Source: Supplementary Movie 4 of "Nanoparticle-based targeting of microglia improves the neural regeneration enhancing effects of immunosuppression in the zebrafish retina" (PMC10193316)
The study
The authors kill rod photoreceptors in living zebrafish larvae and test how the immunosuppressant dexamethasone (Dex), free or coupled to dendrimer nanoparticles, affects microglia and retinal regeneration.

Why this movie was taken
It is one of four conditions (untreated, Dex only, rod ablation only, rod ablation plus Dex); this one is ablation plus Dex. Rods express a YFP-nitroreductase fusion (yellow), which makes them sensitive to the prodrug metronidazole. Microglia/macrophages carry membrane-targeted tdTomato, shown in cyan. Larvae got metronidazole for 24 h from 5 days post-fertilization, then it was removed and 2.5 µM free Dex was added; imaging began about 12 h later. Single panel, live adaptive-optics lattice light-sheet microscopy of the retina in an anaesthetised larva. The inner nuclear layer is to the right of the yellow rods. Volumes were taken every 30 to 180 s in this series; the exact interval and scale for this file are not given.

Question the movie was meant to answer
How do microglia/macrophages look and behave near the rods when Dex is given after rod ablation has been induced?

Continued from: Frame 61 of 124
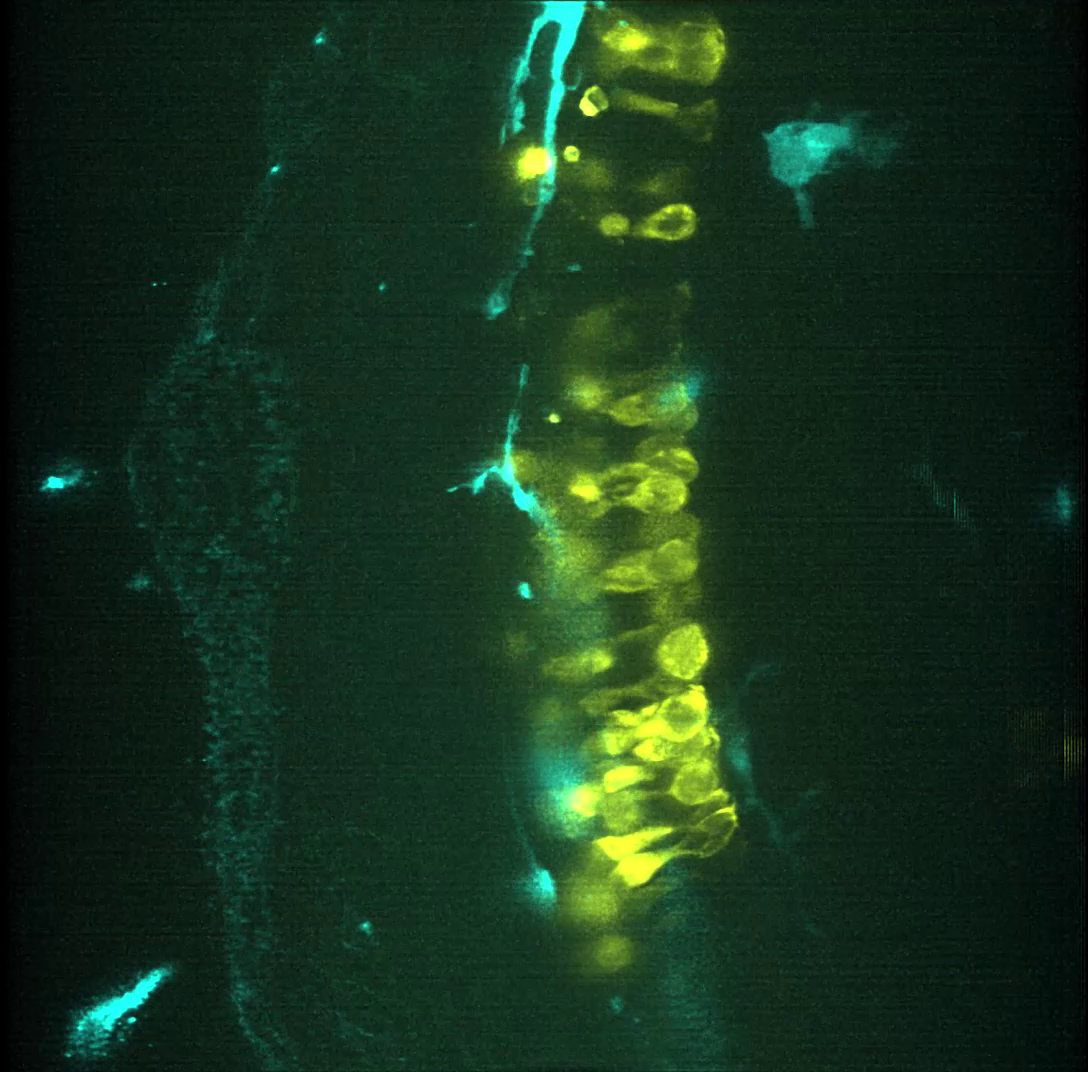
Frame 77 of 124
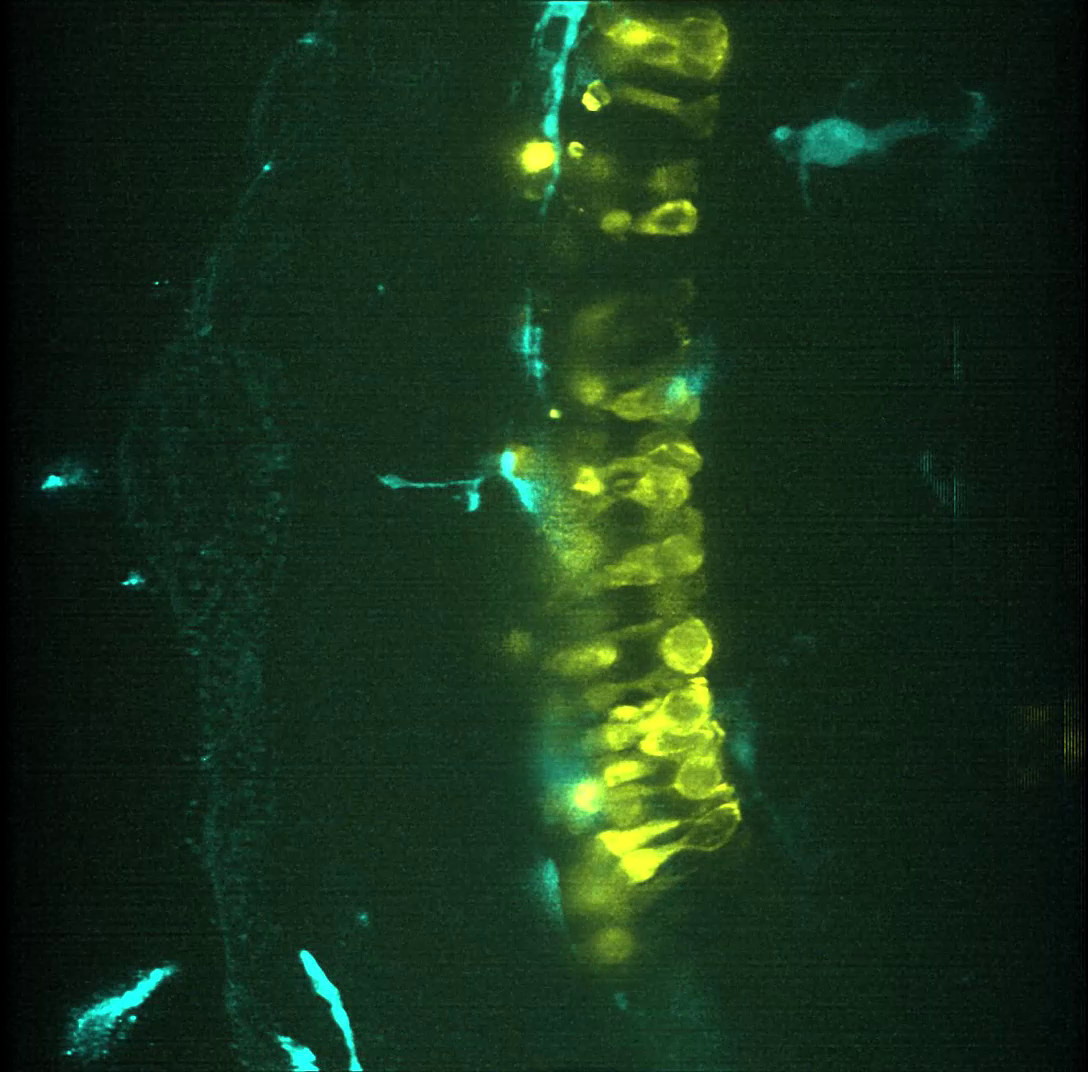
The phagocytes on the outer-segment side are trading territory along the debris. The elongated cell withdraws both arms, its long one ending just past the bright YFP sphere. The cell by the dim sphere first collapses its fine arm into a fan, then regrows an arm along the layer, almost joining a separate tdTomato-positive knob near where the other cell's tip had been. That link then breaks, and a long, knob-tipped arm extends away from the rods instead. No contact between the two cells is visible; mutual avoidance, known for microglia elsewhere, would fit, but so would independent turnover. Another outer arm grows, curves and vanishes.

The inner-side branched cell briefly sends a thin process toward the rods and withdraws it, then condenses its sheets into a compact soma with one long arm reaching deeper, sustaining its repolarisation with little net travel.

A new tdTomato-positive cell or process pushes into view on the outer side, far from the rods and perhaps outside the retina; the marker cannot distinguish resident microglia from infiltrating macrophages. The bright and dim spheres remain, so reach still changes faster than debris is cleared.

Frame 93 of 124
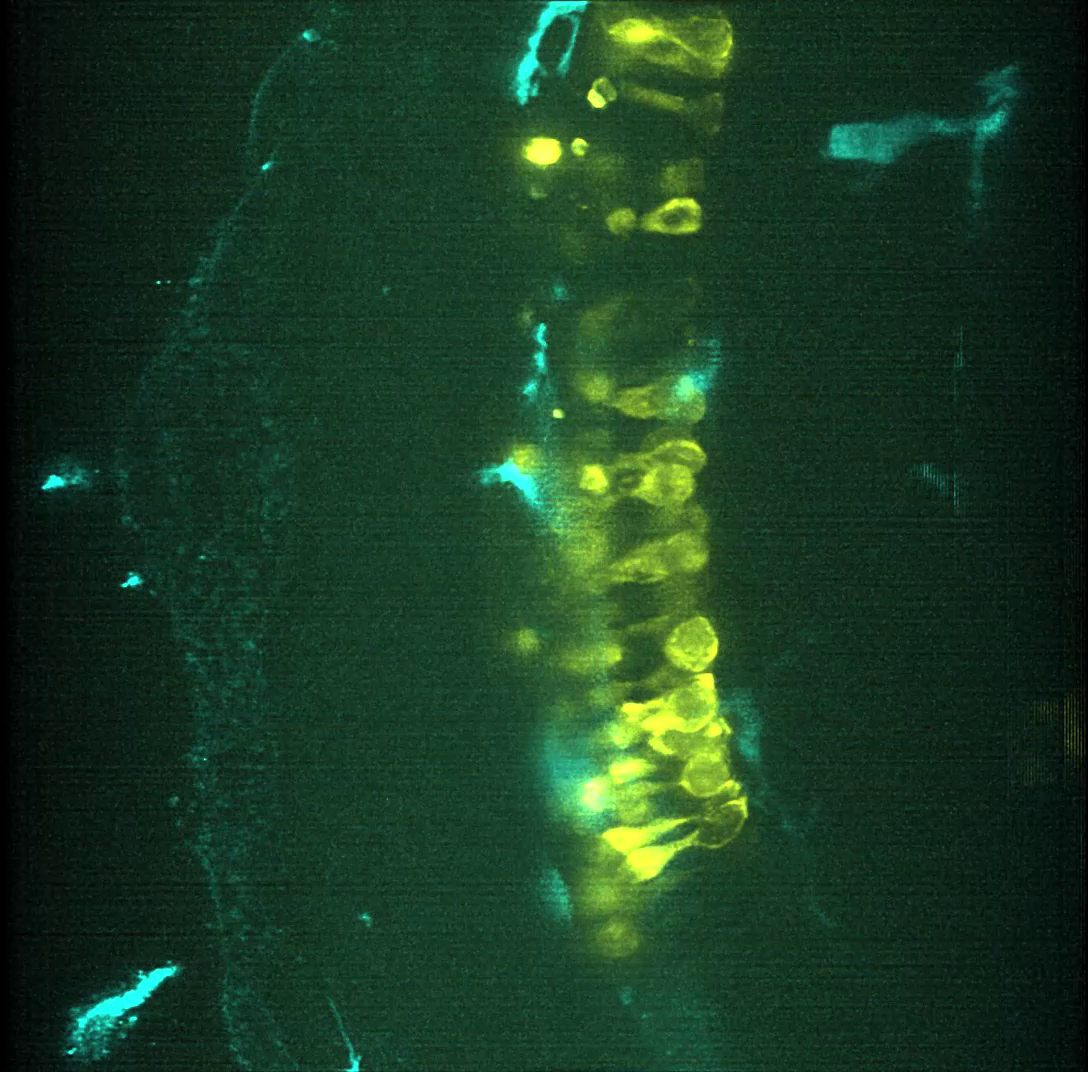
The outer-segment-side phagocytes are redirecting their arms along the debris, while the inner-side branched cell carries its body deeper. The cell by the dim sphere withdraws its long outward arm, briefly re-extends it, then keeps only a stub. Meanwhile the separate tdTomato-positive patch farther along the layer becomes a beaded strand, joins this cell as a thick continuous arm, then thins and breaks up again. The patch is therefore probably this cell's own arm passing in and out of the imaged depth, which weakens my earlier mutual-avoidance reading.

The elongated cell swaps arms: it shortens the one past the bright YFP sphere, sends a second along the sphere's outer side, then pulls back short of it. The sphere survives yet another visit.

The branched cell loses its rod-facing knob and side process, blunts its rear and shifts inward behind an arm that now branches at its tip, which fits rear contraction behind a leading process. The newcomer far from the rods withdraws almost completely, so its entry was not sustained.

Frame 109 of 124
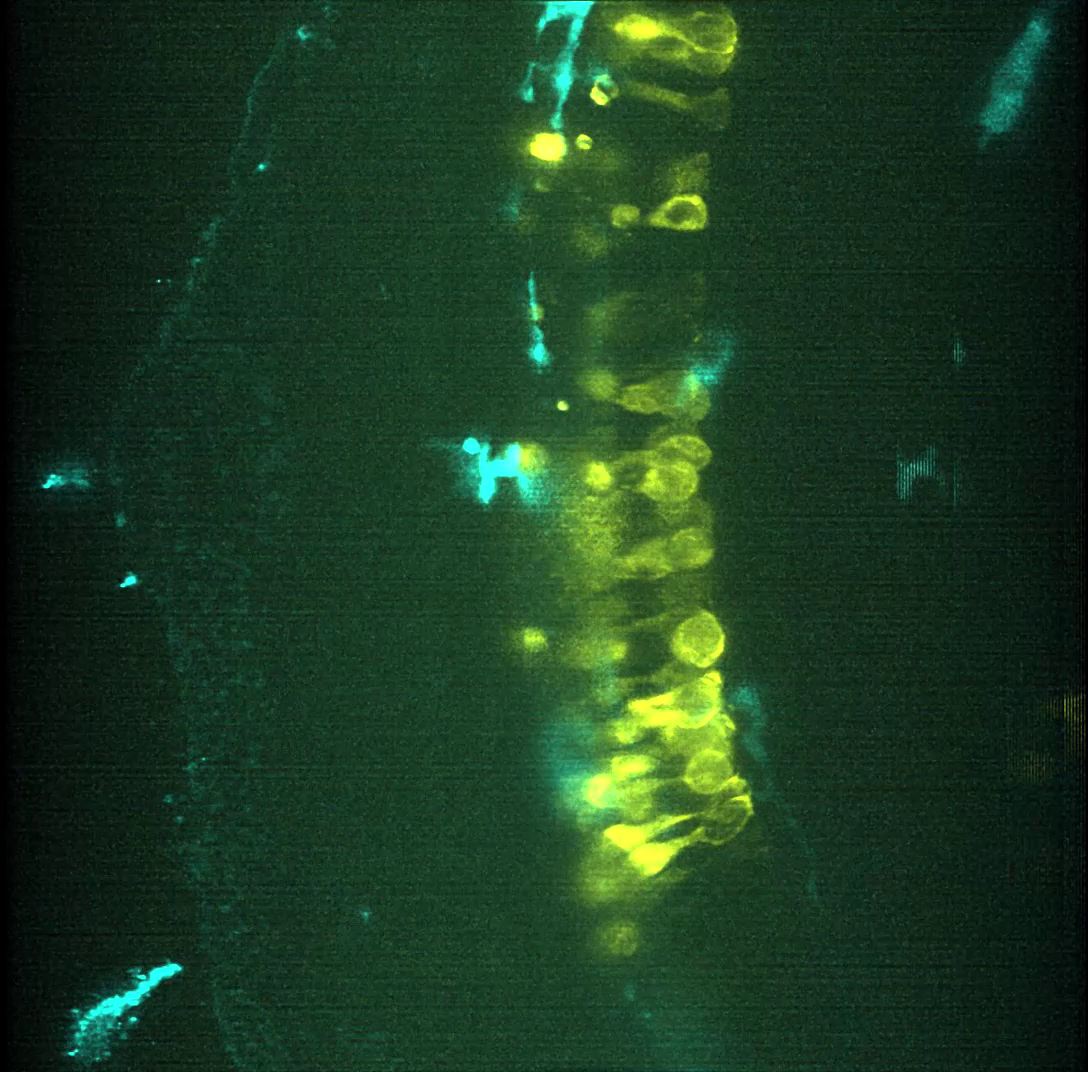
The inner-side branched cell now commits to moving, its body flowing into the leading arm deeper in the retina. Its soma first tapers while the arm's side branches are lost. Then, late and quickly, the rear pulls in by about half a rod length over frames 105–109, leaving a compact, elongated cell farther from the rods. This extends the earlier repolarisation into real travel, probably by rear contraction.

On the outer-segment side, the cell by the dim sphere nearly vanishes from view, reappears as a cap over the sphere, then swells into a lobed mass. It extends a long process away from the rods and withdraws it, ending compact with a knob. The dim sphere remains, so the cap was either incomplete engulfment or overlap in depth. The separate strand disappears and returns as a spindle against a small YFP fragment. Farther along the layer, a knob-like process lands on another YFP body at about frames 95–99 and then leaves it; the body sharpens and brightens rather than shrinking, probably as it comes into focus.

The elongated cell shortens its arms, briefly touches the small ring-like YFP body, then brings an arm to the bright sphere. Both persist, so even closer contact yields no visible clearance.

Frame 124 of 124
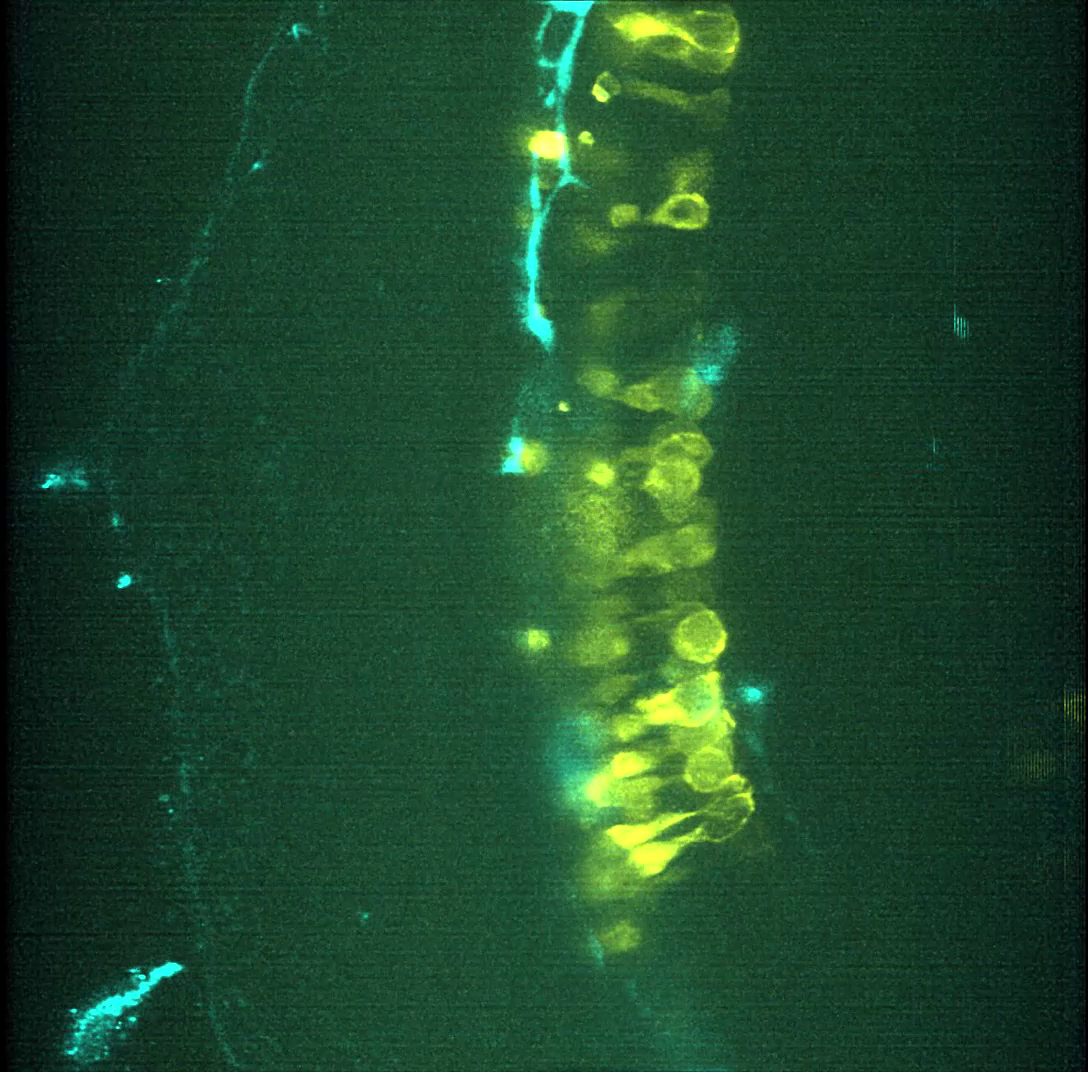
The inner-side branched cell completes its departure, its compact body moving mainly along the inner retina, and somewhat farther from the rods, until it slides out at the edge of the imaged field by about frame 118. Sustained repolarisation has thus become migration, with its earlier deepward course bending back toward parallel with the layer. Because it leaves the field, its destination is unknown.

On the outer-segment side, the elongated cell drives an arm past the bright YFP sphere, and its tip flares toward the rods, then narrows into a fork. The separate strand thickens around its small YFP fragment and late on lengthens back along the sphere, meeting the arm. The sphere is now bracketed but intact. Because the strand now looks continuous with this cell, my assignment of it to the cell by the dim sphere is uncertain; it could mark contact between two cells.

That cell's lobed mass shrinks quickly to a wedge, with a brief hooked process, while faint tdTomato haze appears toward the strand, probably its body shifting out of focus. The dim tdTomato-positive patch at the rod soma stays after the branched cell has gone.

The movie ends with motile phagocytes and persistent bright debris; Dex's contribution needs the ablation-only comparison.

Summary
Microglia/macrophages remain motile around a partly ablated rod layer throughout the movie. Nitroreductase-expressing rods turned metronidazole toxic, and at frame 1 gaps and YFP-filled spheres sit among rods that keep their shape. On the outer-segment side, phagocytes hold their territory and continually extend, fork and withdraw arms along the debris (frames 7–124), probably by actin turnover. The elongated cell repeatedly visits the bright YFP sphere and has bracketed it by frame 124, yet the sphere persists.

On the inner side, a branched cell probes a rod gap until about frame 32. It then moves mainly along the layer by frames 45–61 while turning its protrusions deeper, travels inward by frames 93–109, and slides out of the field, mostly parallel to the layer, by about frame 118. Rear contraction behind a leading process probably drives this. A stout deeper cell with a rounded compartment fades in place by about frame 36, probably by leaving the imaged depth. The interval of 30–180 s implies roughly 1–6 h in total, starting about 12 h after Dex.

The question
After ablation plus Dex, phagocytes flank both faces of the rod layer with changing, often branched or elongated shapes. Those near the outer segments mostly stay and sample debris (frames 21, 45, 93, 124), while one inner-side cell migrates away (frames 45, 93, 118). I saw no unambiguous engulfment; the cap over the dim sphere and the strand around a small YFP fragment (frames 99–124) were the closest candidates. The movie therefore answers the descriptive question partly: few cells are shown, and some bodies lie out of focus.

The companion ablation-only movie also shows remodelling phagocytes on both faces. There, a bulky cell stays in the outer-segment part of the row, and an inner-side cell overlaps YFP bodies within the soma layer. Here the branched cell leaves, and the outer cells mostly show thin arms in focus. Motile tdTomato-positive cells also appear in the two companion movies with intact rods, apparently the untreated and Dex-only conditions, so motility alone says nothing specific about Dex. With one movie per condition, a claim that Dex made cells ramified, less phagocytic or more mobile needs shape and speed measurements across larvae.

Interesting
First, the bright YFP sphere survives repeated contact. It may lack "eat-me" signals, or Dex may restrain engulfment, although dexamethasone enhances uptake of apoptotic cells by human macrophages (PMC3123306). Confidence is high for persistence, low for cause. Phosphatidylserine and acidification reporters, with and without Dex, would test this.

Second, a large YFP body beside the early forked arm loses about a fifth of its peak signal by frame 45 and more than half by frame 93, while nearby rods stay bright. Bleaching alone therefore does not explain it. Other YFP bodies dim too, whereas one near the outer segments sharpens and brightens after about frame 77. A slow change of depth is the simplest reading, but clearance out of plane remains possible. Confidence is moderate for a depth change, low for clearance. Full-volume tracking of YFP content would decide.

Third, a dim tdTomato-positive patch appears beside rod somata from about frame 29, brightens, and remains at frame 124. It arises apart from the branched cell while that cell still occupies its gap, so material left by the departing cell is less likely than a second phagocyte moving in or into focus. Confidence is high for persistence, low for identity. Photoconverting single cells and tracing them through the volume would distinguish these.

